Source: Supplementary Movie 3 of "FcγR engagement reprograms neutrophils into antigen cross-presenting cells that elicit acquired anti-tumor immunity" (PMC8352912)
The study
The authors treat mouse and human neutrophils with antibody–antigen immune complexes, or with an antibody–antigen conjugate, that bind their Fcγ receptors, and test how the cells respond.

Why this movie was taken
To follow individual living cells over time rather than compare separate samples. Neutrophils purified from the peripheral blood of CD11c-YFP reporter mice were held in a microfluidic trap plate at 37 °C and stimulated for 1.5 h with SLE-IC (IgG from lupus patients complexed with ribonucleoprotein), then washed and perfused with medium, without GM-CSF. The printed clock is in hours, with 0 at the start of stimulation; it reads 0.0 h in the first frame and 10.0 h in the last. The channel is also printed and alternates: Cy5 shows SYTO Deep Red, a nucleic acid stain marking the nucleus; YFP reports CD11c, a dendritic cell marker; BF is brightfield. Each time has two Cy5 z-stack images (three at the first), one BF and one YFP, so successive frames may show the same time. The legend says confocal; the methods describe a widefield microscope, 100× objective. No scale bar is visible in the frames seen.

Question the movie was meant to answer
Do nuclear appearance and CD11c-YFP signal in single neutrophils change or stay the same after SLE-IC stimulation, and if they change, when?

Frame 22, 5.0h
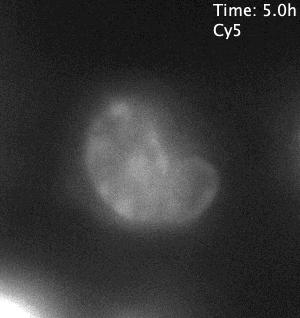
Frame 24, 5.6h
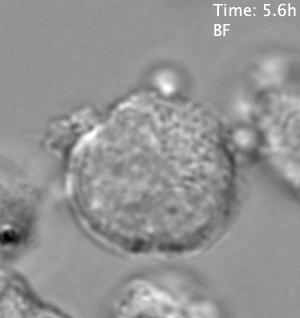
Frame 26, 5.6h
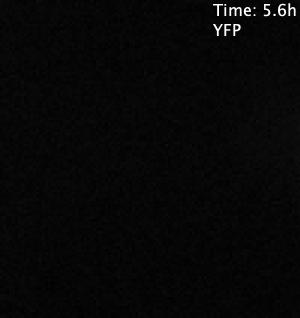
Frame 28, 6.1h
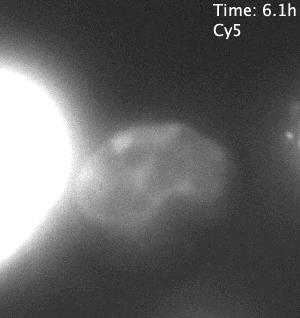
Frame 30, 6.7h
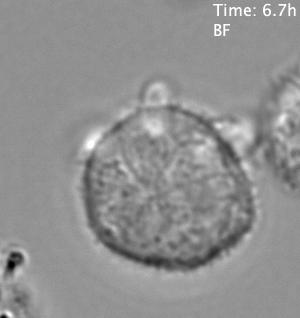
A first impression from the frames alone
Nuclear consolidation precedes detectable CD11c reporter by hours in one tracked cell. Seen: separate lobes at 3.4 h give way to a notched body at 5.0 h, a kidney form at 6.1 h and an almost undivided body by 8.4 h, while YFP over this cell stays at noise through 9.5 h. My summary of the later recording puts the first clear YFP at about 10–10.5 h. Inference: remodelling of the segmented nucleus does not wait for visible CD11c expression, so it may be an early step or a separate branch of the response. YFP translation and maturation could hide roughly an hour or more of the lag, which is less than the gap seen. Lobe overlap in depth, the single cell and the lack of an unstimulated control limit the claim.

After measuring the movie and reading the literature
Nucleus reshapes before CD11c in one neutrophil
In the one filmed mouse neutrophil the lobed nucleus starts to merge about five hours before the dendritic-cell reporter becomes visible, but the paper already plots both times for nine cells, and in five of them the reporter came first.

What could not be tested comes first. There is no unstimulated trapped cell, no transcript timing and no 3D series in the movie, and my automatic shape score failed on the obviously lobed first frame. Cause and mechanism are therefore untested, and the movie speaks for one cell.

In that cell (1 of 1) the nucleus changes before the reporter can be seen. It has discrete lobes at 2.8-3.4 h, is a notched body at 5.0 h, kidney-shaped at 6.1 h and nearly undivided by 7.3-8.4 h. The path is uneven: two parts reappear at 5.6 h, and deep clefts return after about 18 h.

YFP over the cell is indistinguishable from background through 9.5 h, first rises at 10.0-10.5 h and is unmistakable at 11.7 h. Display gain appears to vary, so I used noise units; the same measurement finds a positive neighbour from 5.0 h. Automatic masks gave slightly raised ratios at 7.8-8.9 h, probably from that neighbour. The lag is 5.0-5.5 h from the notched stage but only 1.6-3.2 h from the near-undivided stage, so reporter maturation could fill much of the shorter figure.

Supplementary Fig. 3b appears to show this cell, rotated, in two or three planes: one large nuclear body in all three planes while YFP is dark. Matching images carry labels up to about 2.2 h later than the movie clock, so absolute times are uncertain; the order holds on both clocks.

The finding is not new and does not generalise. Fig. 1g plots both times for nine cells: 4 of 9 nucleus-first, 5 of 9 YFP-first, one of those by only 1 h. The mean difference is 1.1 h (paired p=0.53); Spearman is 0.31 (p=0.42) and Pearson 0.43 (p=0.25), digitised by me. One Supplementary Fig. 3a cell is strongly YFP-positive with a nucleus that still looks lobed. Among these cells, nuclear change as scored is not required before visible CD11c.

The weaker inference, separately timed events, is compatible with the nine pairs and sits awkwardly with the authors' reply that they occur "at the same time". Nine eye-scored cells cannot tell independence from noisy timing around one trigger. The nearest paper opened is the source itself; other hybrids papers opened report endpoint or population data. What is left as new is only that comment and the clock mismatch.

Verdict: real in this cell, already plotted by the source, low interest.

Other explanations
1. Nuclear remodelling is an obligatory early step before CD11c. For: this cell and other nucleus-first cells (4 of 9 in Fig. 1g). Against: 5 of 9 are YFP-first, and the first Suppl. Fig. 3a cell is faintly YFP-positive at 9.3 h and strongly at 17.5 h with a nucleus that still looks lobed. Reporter delay makes YFP look late, so it cannot produce YFP-first cells; eye-scoring of the nucleus could. Likelihood 0.05.
2. Apparent consolidation is lobe overlap, rotation or focus. For: planes at figure 5.0 h look lobed or compact depending on plane; two parts return at 5.6 h and late; silhouette metric shows no trend. Against: all three planes at figure 9.1 h show one body. Contributes to frame-to-frame changes; as the whole explanation 0.1.
3. The lag is detection or maturation delay. For: variable display gain, one YFP image per time; from the near-undivided stage the lag is only 1.6-3.2 h, which an hour or more of maturation (established knowledge, not measured) could largely fill. Against: 5.0-5.5 h from the notched stage, and a neighbour is detected in the same frames from 5.0 h. Likelihood as the whole lag 0.15.
4. Generic activation, ageing or NET-like swelling. For: no unstimulated trapped cell is filmed; a referee raised NETosis. Against: the cell stays intact, moves and becomes YFP-positive. Not excluded for the early shape change; 0.2.
5. Two different cells joined at 10.5/11.7 h. For: gap and new setting. Against: brightfield tracking every 2 min, and YFP already rising at 10.0-10.5 h. Likelihood 0.05.
These overlap: rivals 2-4 can each contribute.

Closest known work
Nearest: PMC8352912 (opened, source): same experiment and apparently same cell; Fig. 1g plots exactly the two times compared here. Left as new: only a comment on the lack of fixed order in its nine pairs, and the label/clock mismatch.
PMC3836785 (opened by keyword): mouse ring-shaped band neutrophils with GM-CSF become CD11c+ neutrophil-DC hybrids, assessed on day 6; immature cells, endpoint readout.
PMC12150689 (opened by keyword): infected human neutrophils gain CD83; flow cytometry, no single-cell nuclear timing in the passages read.
PMC3527425 (opened by keyword): CD11c-promoter lineage tracing marks about 30% of splenic granulocytes; a caution on marker specificity, in a different mouse strain.
PMC6288403 (opening only): review of neutrophil nuclear shape.
Matsushima et al. 2013, Blood: cited in the referee file, not opened.

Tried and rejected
Tests the claim needs that could not be run: 3D lobe count over time (one plane per time in the movie), unstimulated and receptor-deficient trapped cells (not filmed), Itgax transcript timing (not available), per-cell tracking in more cells (only one filmed). Tried: whole-cell auto masks for YFP merged with bright neighbours, replaced by hand-set ellipses. Raw YFP grey levels rejected because display gain varies. Otsu nuclear silhouettes failed the 0 h positive control and caught neighbour glare. Movies 1 and 2 as time controls: endpoint stacks only. Movies 4 and 5 not opened: lymph-node intravital imaging. Numerical registration of figure to movie not possible (no figure files in the sandbox), so the clock mismatch rests on matching neighbours, beads and debris by eye.

